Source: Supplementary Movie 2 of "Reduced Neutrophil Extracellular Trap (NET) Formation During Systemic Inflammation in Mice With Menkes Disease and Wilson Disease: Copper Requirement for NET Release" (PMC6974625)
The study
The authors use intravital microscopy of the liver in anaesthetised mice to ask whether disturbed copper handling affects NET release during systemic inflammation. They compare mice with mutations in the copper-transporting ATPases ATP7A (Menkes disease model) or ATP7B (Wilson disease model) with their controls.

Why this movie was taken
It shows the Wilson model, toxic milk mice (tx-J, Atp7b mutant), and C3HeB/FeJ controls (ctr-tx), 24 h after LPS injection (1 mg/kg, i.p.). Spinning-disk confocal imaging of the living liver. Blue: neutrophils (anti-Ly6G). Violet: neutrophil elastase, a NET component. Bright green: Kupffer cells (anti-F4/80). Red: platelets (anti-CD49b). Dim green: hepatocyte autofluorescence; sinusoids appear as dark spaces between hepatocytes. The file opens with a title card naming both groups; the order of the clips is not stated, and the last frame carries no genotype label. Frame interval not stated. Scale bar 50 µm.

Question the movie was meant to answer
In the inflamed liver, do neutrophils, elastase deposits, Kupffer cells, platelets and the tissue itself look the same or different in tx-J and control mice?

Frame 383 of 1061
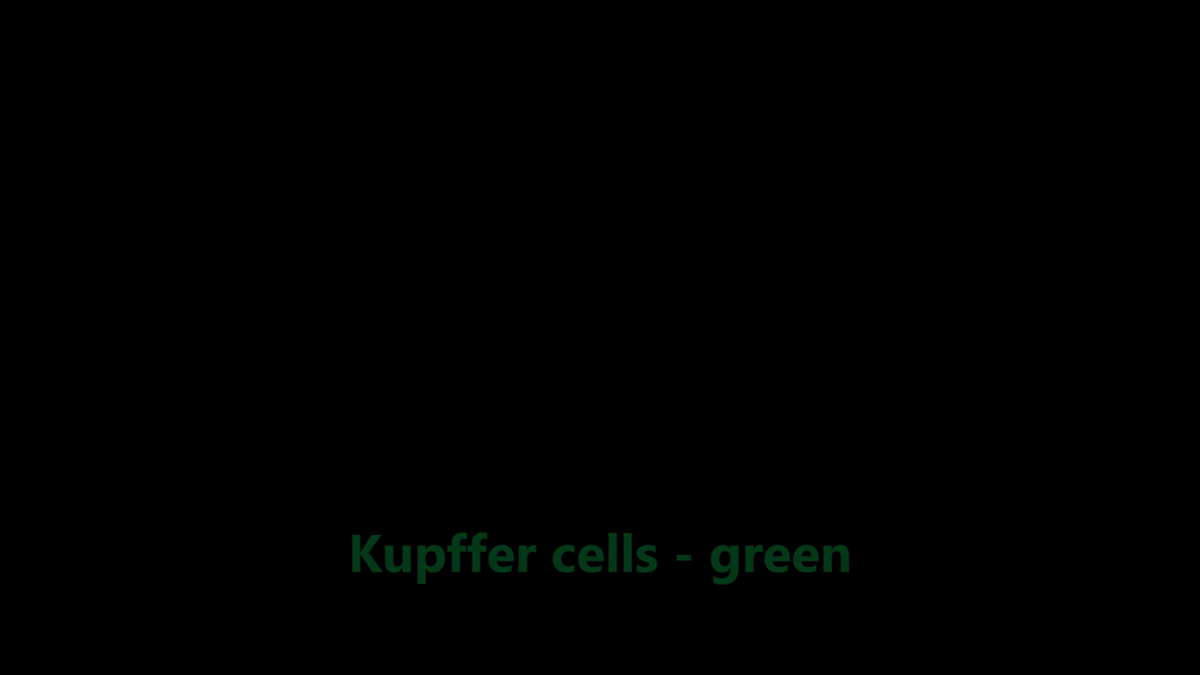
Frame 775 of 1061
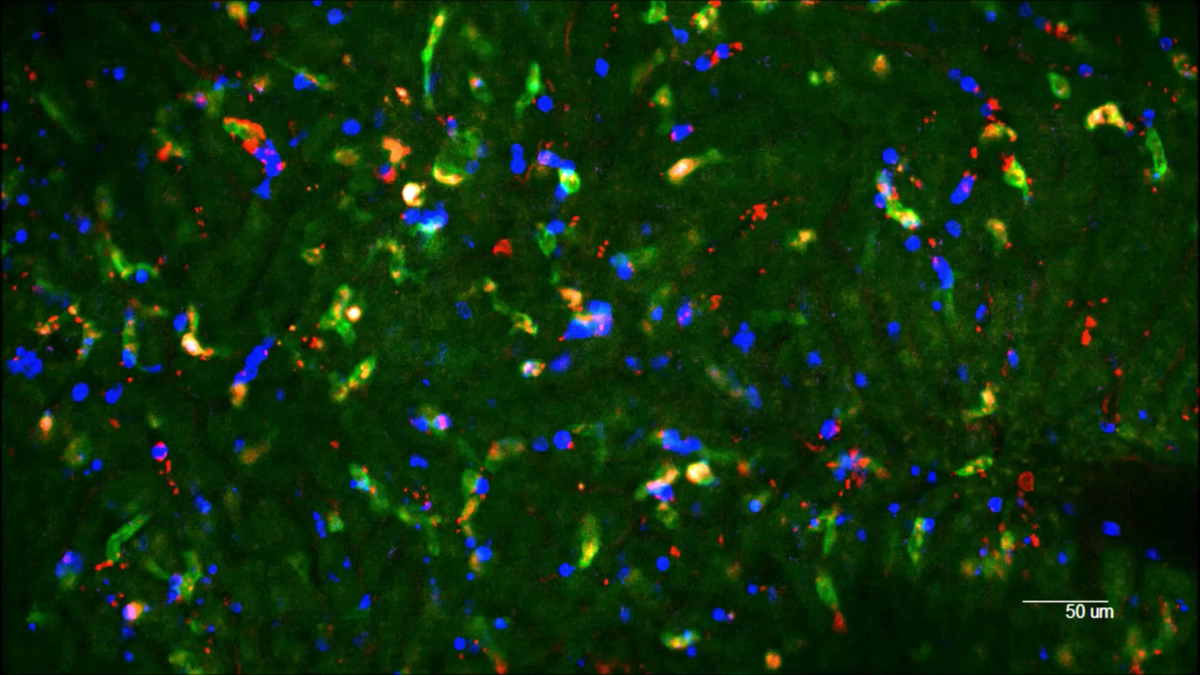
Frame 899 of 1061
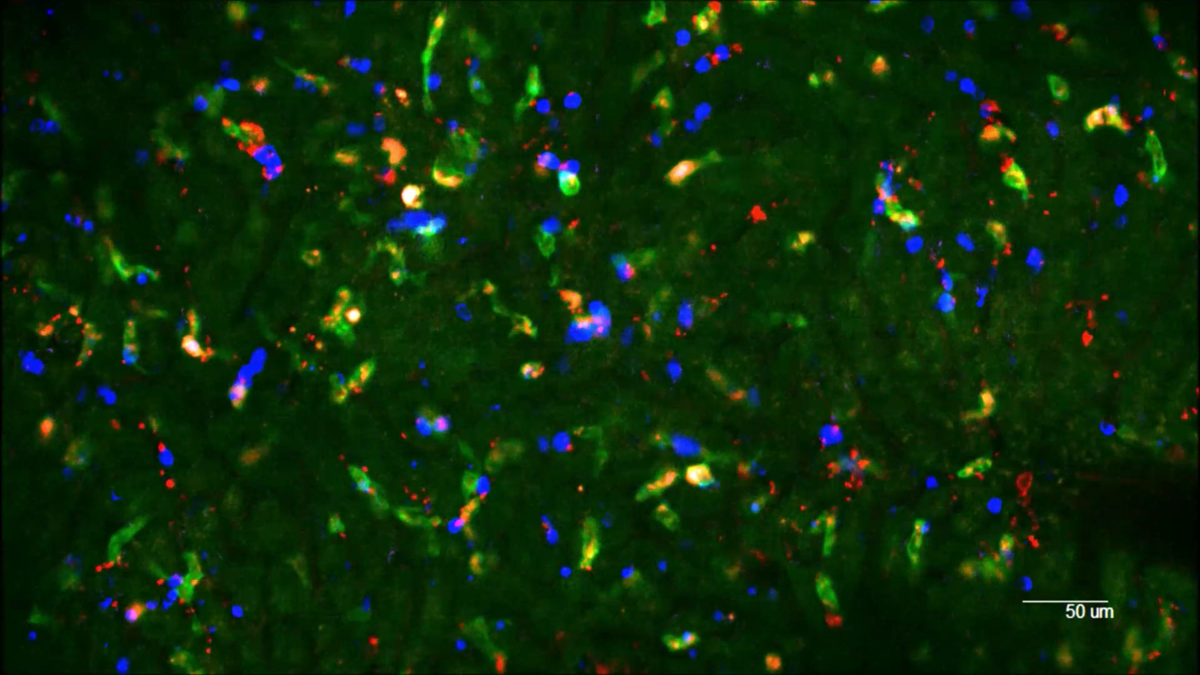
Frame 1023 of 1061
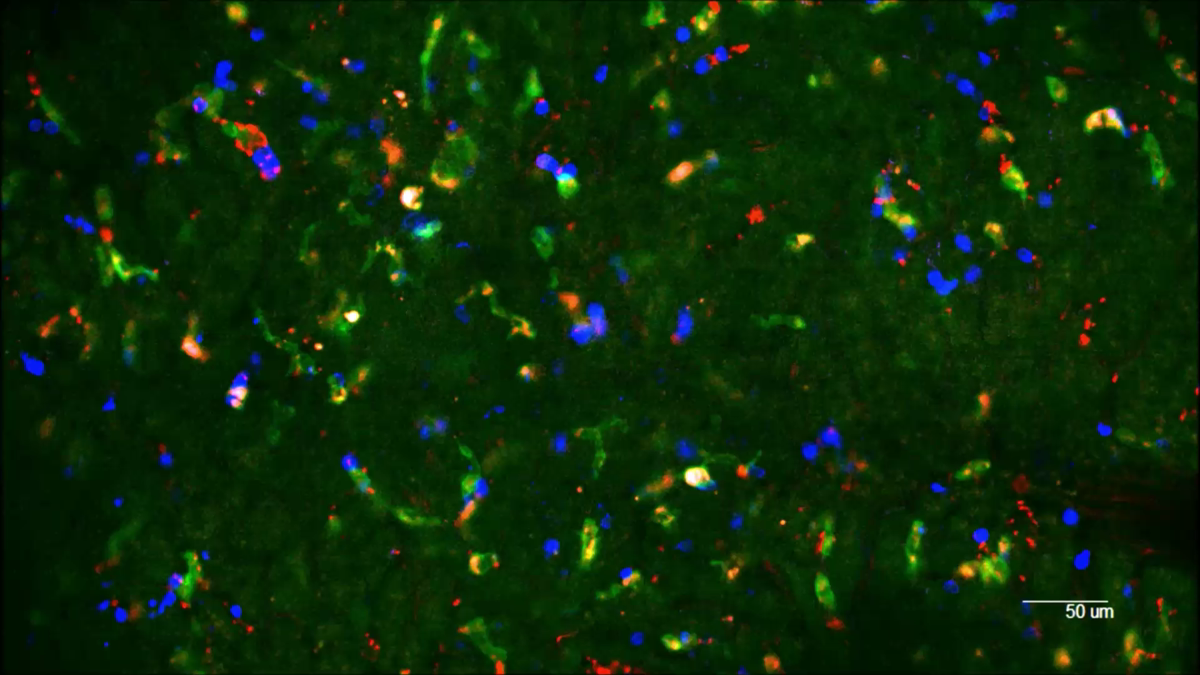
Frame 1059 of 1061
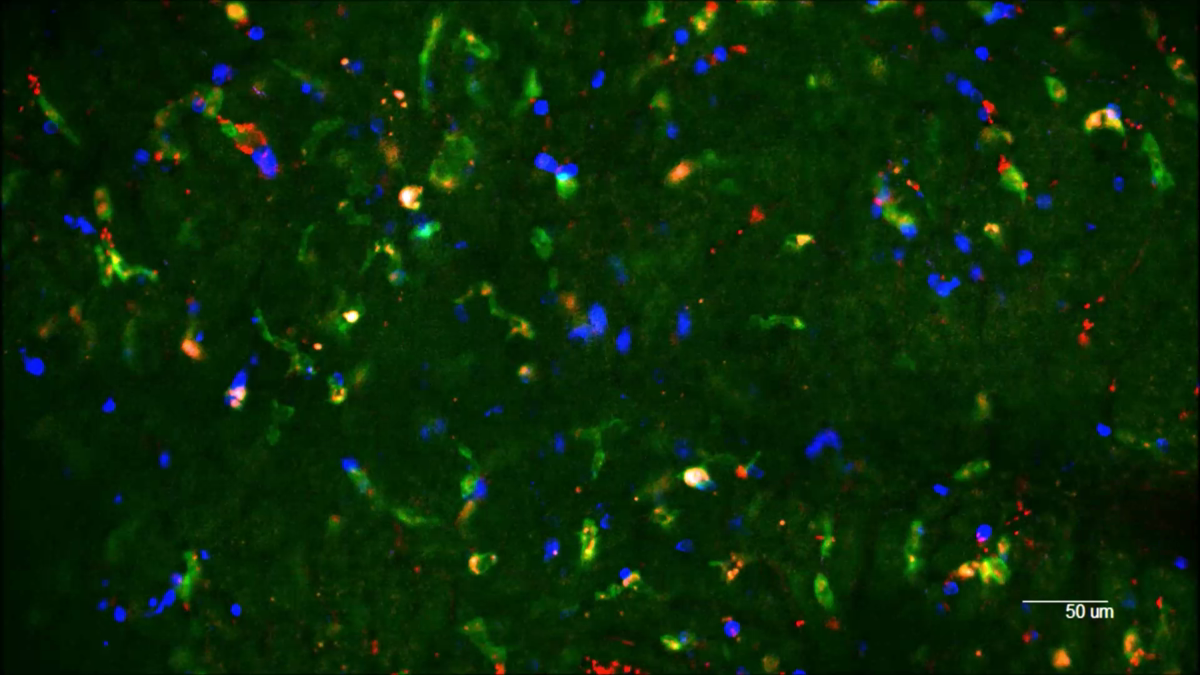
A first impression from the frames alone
Neutrophil retention is uncoupled from extracellular elastase in the Wilson liver. Earlier measurements put Ly6G area about three to five times higher in the tx-J field, while fixed extracellular elastase covers about two to five times less area. The tx-J frames on the sheets agree: many neutrophils, violet-pink signal mostly confined to cells, and no deposits spreading along sinusoids. More neutrophils would be expected to leave more NET-like material. Inference: copper-loaded neutrophils may fail to release NETs, the deposits may be cleared faster or anchored less well, or the cells may be recent arrivals. One field per group without a DNA label cannot separate these.

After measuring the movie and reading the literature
More neutrophils but less released elastase in Wilson liver
In one filmed liver field per genotype, the Wilson disease mouse has about four times the neutrophil area of its control but less elastase outside cells for each neutrophil, which is already the main result of the source paper.

Counter-evidence first: in this movie the absolute fall in free elastase is not secure. If the control clip is dimmed to match the hazier Wilson tissue, the control still has more free violet signal at 5 of 5 thresholds, but every bootstrap interval includes no difference. A looser colour rule also gives near-equal areas. There is 1 field per genotype.

What is secure for these two fields is the ratio. After LPS, neutrophils lodge in liver sinusoids and leave elastase-bearing NET material on the walls. The tx-J field holds 70 neutrophil bodies against 18 in ctr-tx, 4.5 times the Ly6G area. Free violet per neutrophil area is 7.6- to 22-fold lower undimmed and 5.3- to 12.6-fold lower after dimming, with or without blur; the lowest interval bound is 2.4. Undimmed free area is 1.6- to 4.8-fold lower. Deposits are reduced, not absent (24 of 40 against 31 of 40 tiles).

The Menkes movie contrasts: its mutant has few neutrophils and fewer deposits, without a shortfall per neutrophil area. So the mismatch appears in 1 of 4 clips. Longer retention is not supported: Ly6G pixels persist about equally in tx-J and control.

The cause cannot be seen here. The movie has no DNA label and merged colours, in which platelets over neutrophils can mimic violet. The paper supplies the support: less NE area (Fig 1B), more neutrophils (Fig 3A), sparse DNA-elastase overlap (Fig 2) and fewer NETs from isolated tx-J neutrophils (Fig 5A). It states the conclusion outright and cites this movie. Reduced release is the best explanation, about 60%.

Its copper mechanism is less settled. Liver copper is raised but plasma copper is lower in tx-J (Fig 7A). Isolated ms/- neutrophils show a similar fall. The plot in Fig 9A lacks the LPS bar at 1 µg/ml, the dose shown only by images. With LPS, neutrophils keep about 80-90% viability at 1-3 µg/ml copper (Fig 8A), so death alone need not explain NET loss. Chelated C57Bl/6J mice show more NE area with fewer neutrophils (Fig 6), but their untreated LPS controls combine many neutrophils with little elastase, so this pairing is not unique to copper excess.

Haze, faster clearance, weaker anchoring and engulfed neutrophils remain possible. A related uncoupling was reported for obese mice (PMC7918512). What is left as new is a per-neutrophil ratio from one field each. The result is the paper's own, so it scores low.

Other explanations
1. Detection loss in dim, hazy tissue; about 20% as main cause and a likely contributor. For: tx-J median green 38-42 against 58-63; dimming the control removes the certainty of the absolute gap at 5 of 5 thresholds; Fig 7C shows poorly visible sinusoids in tx-J. Against: the per-neutrophil gap remains at 5 of 5 thresholds; Supplementary Fig 1 shows the same difference and Methods state common thresholds on z-stacks. No true exposure-matched test can be run on this file.

2. Faster clearance or weaker anchoring; about 10%. For: sinusoidal NETs are anchored partly by VWF (PMC4389265), and sinusoids are altered. Against: untested here and in the paper; Kupffer cells are fewer (Fig 4A).

3. Count raised by recent, dying or engulfed neutrophils; about 10%. For: neutrophils inside tx-J Kupffer cells (Fig 4D), overlaps in a check. Against: many free Ly6G cells; arrival time not testable.

4. 'Retention', as in the first reader's title: not supported. Pixels on in more than 80% of frames, as a share of the union: 0.11 in tx-J, 0.13 in control; first-frame pixels still on later 0.40 vs 0.37. Frame intervals are unknown.

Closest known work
Nearest: PMC6974625 (opened, the source): same mice, same movie, same conclusion with n = 3 mice/group. Left as new: only an explicit per-neutrophil ratio from this movie and its dimming test.
PMC7918512 (passages opened): obese endotoxemic mice cast fewer liver NETs, not from lower neutrophil number by a NET-to-neutrophil measure, attributed to poor neutrophil-platelet interaction. Same kind of uncoupling without the copper model.
PMC4389265 (passages opened): NETs in liver sinusoids anchored via VWF and incompletely removed by DNase; bears on the clearance rival only.

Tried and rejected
Single-frame violet far from neutrophils: 0-36 px in both clips, uninformative. Time median with loose colour rule: contaminated by white/yellow Kupffer-type cells, near-equal areas. First version of the final measurement returned no output, rewritten. Dimming, blur and tile bootstrap: absolute elastase gap no longer secure, per-neutrophil gap kept. Scale, drift and clip order rejected as explanations. Ly6G area falls during both Wilson-movie clips (6921 to 4191; 28407 to 14035 px), so counts depend on time point, but tx-J stays higher. 'Retention' not supported. Not runnable here: DNA label, raw channels, matched exposure, unstained violet channel, more fields.

